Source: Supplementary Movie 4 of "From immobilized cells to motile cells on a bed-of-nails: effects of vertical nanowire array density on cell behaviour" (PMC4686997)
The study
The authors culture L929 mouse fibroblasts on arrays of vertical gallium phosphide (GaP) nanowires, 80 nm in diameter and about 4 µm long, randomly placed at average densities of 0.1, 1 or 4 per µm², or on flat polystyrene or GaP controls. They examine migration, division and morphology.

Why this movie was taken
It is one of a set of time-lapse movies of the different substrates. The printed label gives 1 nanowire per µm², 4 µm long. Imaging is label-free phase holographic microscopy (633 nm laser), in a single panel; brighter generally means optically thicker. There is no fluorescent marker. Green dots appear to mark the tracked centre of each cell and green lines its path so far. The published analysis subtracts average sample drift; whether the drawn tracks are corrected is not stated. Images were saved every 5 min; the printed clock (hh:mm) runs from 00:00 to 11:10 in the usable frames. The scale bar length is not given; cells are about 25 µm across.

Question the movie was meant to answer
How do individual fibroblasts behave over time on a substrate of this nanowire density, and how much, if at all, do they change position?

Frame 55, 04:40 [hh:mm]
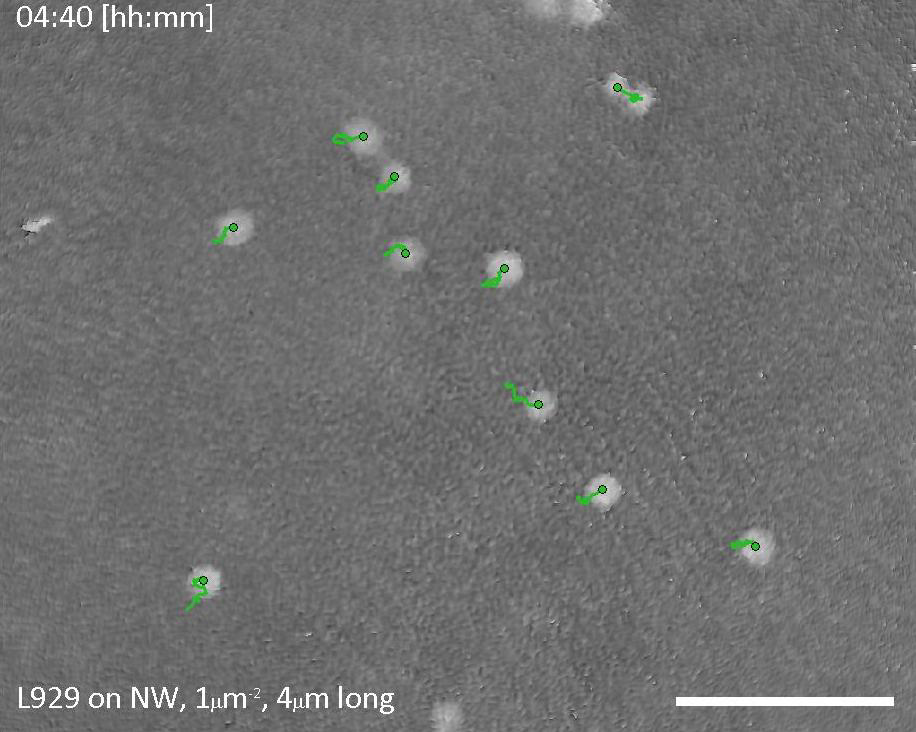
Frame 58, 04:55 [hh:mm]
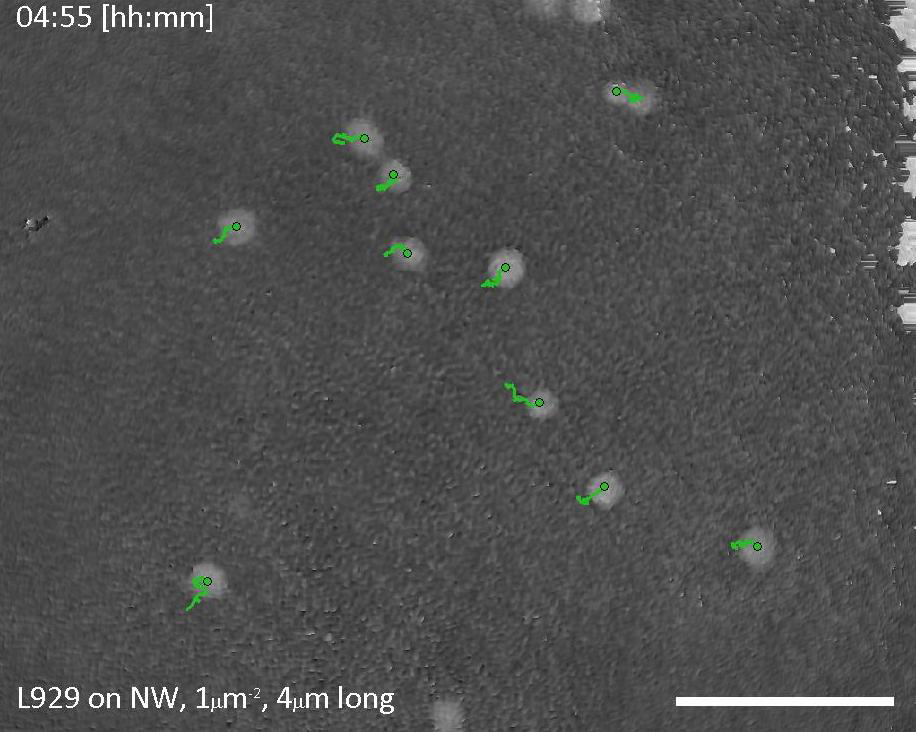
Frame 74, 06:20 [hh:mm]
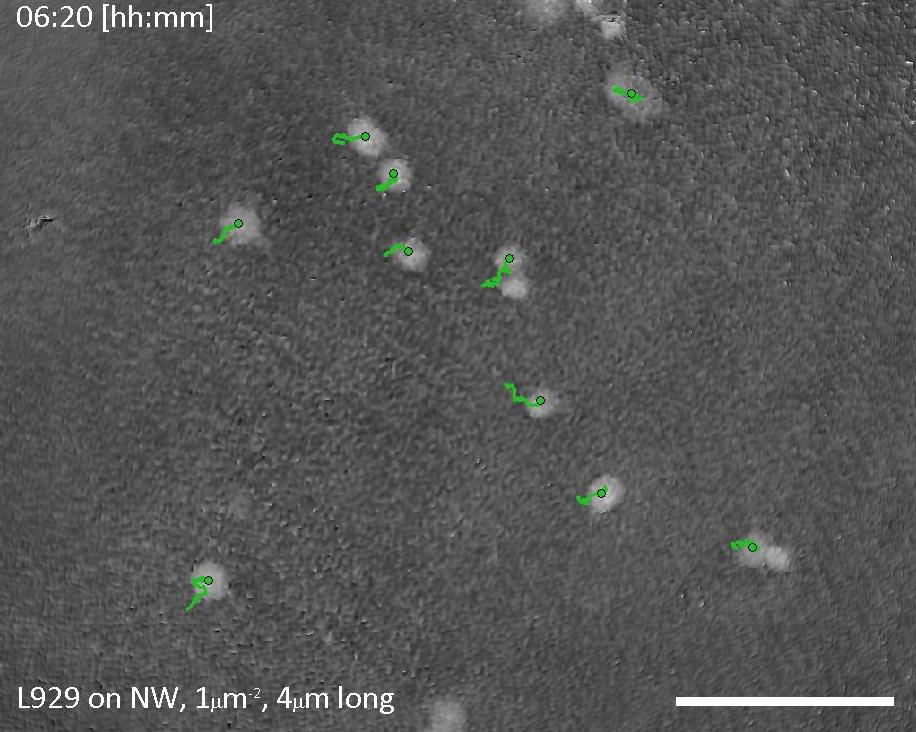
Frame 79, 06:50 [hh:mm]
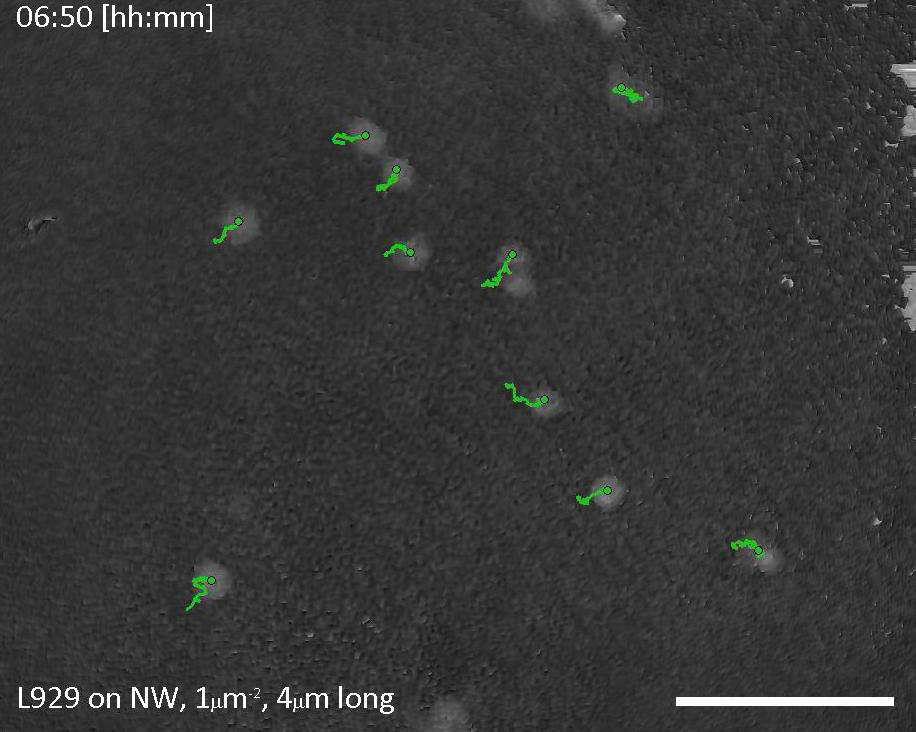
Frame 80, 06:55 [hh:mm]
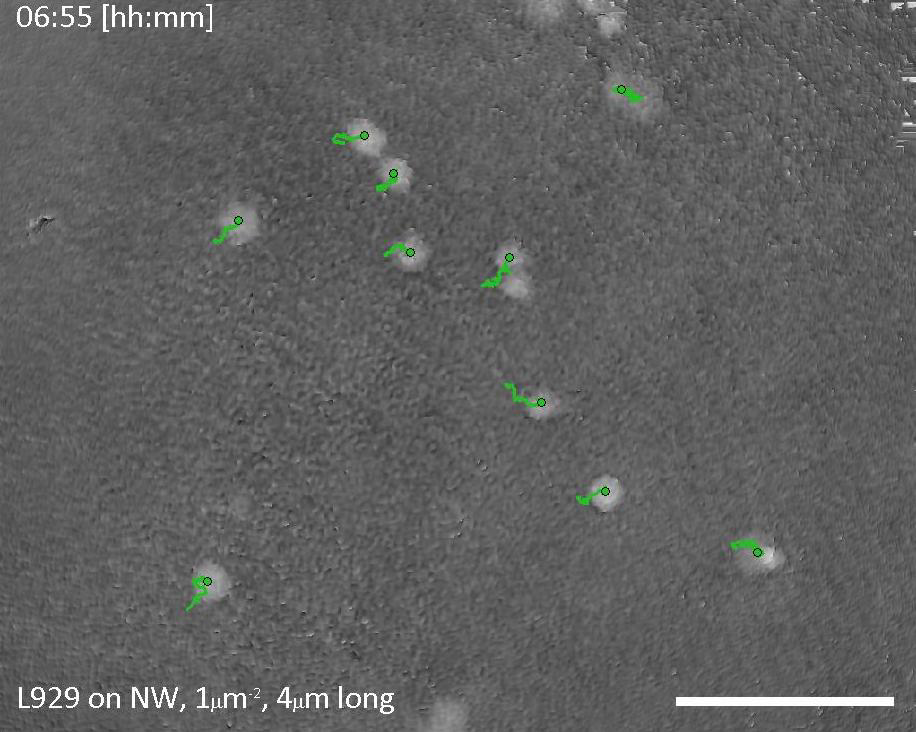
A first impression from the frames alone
Cells whose two lobes re-merge are the ones that later flatten, while bodies that stay separate remain round. Frames show four tracked cells becoming two-lobed. In two of them (upper-right, two-lobed at 04:35 and merged by 05:10; lower-right, two-lobed by 06:20 and a single outline by 06:50) the lobes draw back together. These two later become the broadest, faintest tracked bodies: the upper-right almost at once and progressively to 11:10, the lower-right after about 10:00. The two persistent pairs stay compact, one for over five hours. Established knowledge: a regressed furrow gives a binucleate cell, and the background notes cite aborted division on GaP wires. Inference: a larger merged cell may gain enough membrane or wire contacts to spread, or failed abscission and spreading may share a cause, such as strong adhesion to the wires pulling the furrow open. Only four cells support this, and daughters respreading in contact would look alike.

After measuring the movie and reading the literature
Re-merged cell pairs later show two lobes
Two dividing cells that seemed to fuse back into one and flatten both show two lobes again later in the same movie, which fits touching sister cells better than failed divisions, although no label was present to prove it.

The claim is that dividing fibroblasts whose lobes re-merge have failed to divide and later flatten, while pairs that stay apart remain round. The test it needs, counting nuclei or membranes, cannot be run on this unlabelled movie.

The early events are seen. The upper-right cell is two-lobed at frames 54-58 and a single outline soon after. The lower-right cell is two-lobed at 72-78 and single by about 82-104. Two other cells keep two visible bodies.

The contrast in flattening holds for 1 of 2 merged cells at the stated time. Median areas at frames 121-130 are 3028 px (upper-right), 1822 (lower-right), 1761 and 1358 (persistent pairs), and the upper-right cell was already the largest of the four before division. One daughter of the 'compact' central pair is itself spread at frame 125. Later, lower-right does exceed the persistent pairs (2435 against 1634 and 1766 at frames 211-220), which favours the first reader's ordering. Yet the clearly separate lower-left pair also reaches about 2500 (plot).

The file continues to 20:00, and 2 of 2 merged bodies become two-lobed again. Lower-right draws out into two similar lobes by frames 166-225, its waist ratio falling from 1.00 to 0.40. Upper-right falls to 0.55-0.72. Against this, neither splits into two contours, and lower-right re-rounded as a single bright body at frames 101-110, as a binucleate cell might.

Two mergers whose outcome is clean both end as two cells. The lower-left cell is two-lobed at frame 140, nearly one outline at 150, and separate bodies from 157. On sparser wires (Movie 3) one cell goes from two lobes to one outline to two distinct cells. Another Movie 3 division flattens without merging. Divisions in Movies 2 and 5 were not scored.

The best explanation, inferred, is completed division with sisters that touch, overlap and respread: about 75% for lower-right and 60% for upper-right. Furrow regression remains possible, chiefly for upper-right. Cause and mechanism, including wire adhesion, are untested, and nothing here extends beyond these few cells.

The source paper does not describe these sequences but reports more multinuclear cells at this density and suggests impaired cytokinesis on wires. The same group's 2013 paper describes aborted divisions giving very large spread cells. The biological idea is already in print, and these cells add no good support for it.

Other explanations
1. Furrow regression giving a binucleate cell that spreads (first reader). LR about 18%, UR about 33%. For: LR's re-rounding as a single body; no clean gap in either; about 17% multinuclear cells at this density after 96 h; aborted division followed by very large spread cells in the 2013 study. Against: both become two-lobed again; at the stated time LR is no larger than an unmerged pair; cells that do resolve into two also merge in between.

2. A regressed cell that later divides again. About 5%. For: LR's rounding at frames 101-110 and two lobes late. Against: that rounding is followed by flattening, and the lobes appear about five hours later without a second rounding.

3. Imaging artefact (phase noise, gain changes, track overlay). About 5% for the lobes; a likely contributor to UR's apparent breadth, as it lies near the noisy edge. UR's spread persists for over 150 frames.

4. Chance or starting size, for the association. Likely: four cells, one outlier at the stated time, and that cell was already the largest before division. Time since division alone does not explain it, because the late-dividing lower-left pair also becomes large.

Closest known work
Nearest: PMC4282547 (opened by keyword passages; same group, L929 on GaP wires, 1 per square micrometre). Same: on long wires division is often prolonged and aborted and the cell spreads as one very large cell, with multinuclear cells counted; one such cell later divided into four. Differs: mainly 6.7 micrometre wires (16% multinuclear, against 3.7% on 3.8 micrometre); the passages read contain no comparison of re-merged and separate pairs. Left as new: only the caution that a temporary single outline can precede two cells, seen in a few cells.

PMC4686997 (source, opened): multinuclear counts and a cytokinesis hypothesis, with no such live sequence described.

PMC4571092 (abstract opening only): matrix stiffness and cytokinesis; no wires.

PMC5823655 (abstract opening only): tension-driven abscission in fibroblasts.

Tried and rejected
- Integrated phase as a test of one cell against two: rejected, because grey gain changes from frame to frame.
- One-blob against two-blob fit: no output. Replaced by a contour-waist measure on gain-normalised, overlay-masked five-frame medians. Its printed output was cut off during the lower pair's last rows, so lower-left values are read from its plot.
- My first reading that LR showed no rounded stage after merging was wrong: it rounds at frames 101-110. Confidence was lowered.
- The large round Movie 3 cell (frames 56-120), which becomes irregular and then one very broad body, might be an aborted division. It shows blebs rather than two clear lobes, so it is counted for neither side.
- Movies 2 and 5: divisions not scored.
- Three literature searches gave no direct match on sister re-merging.

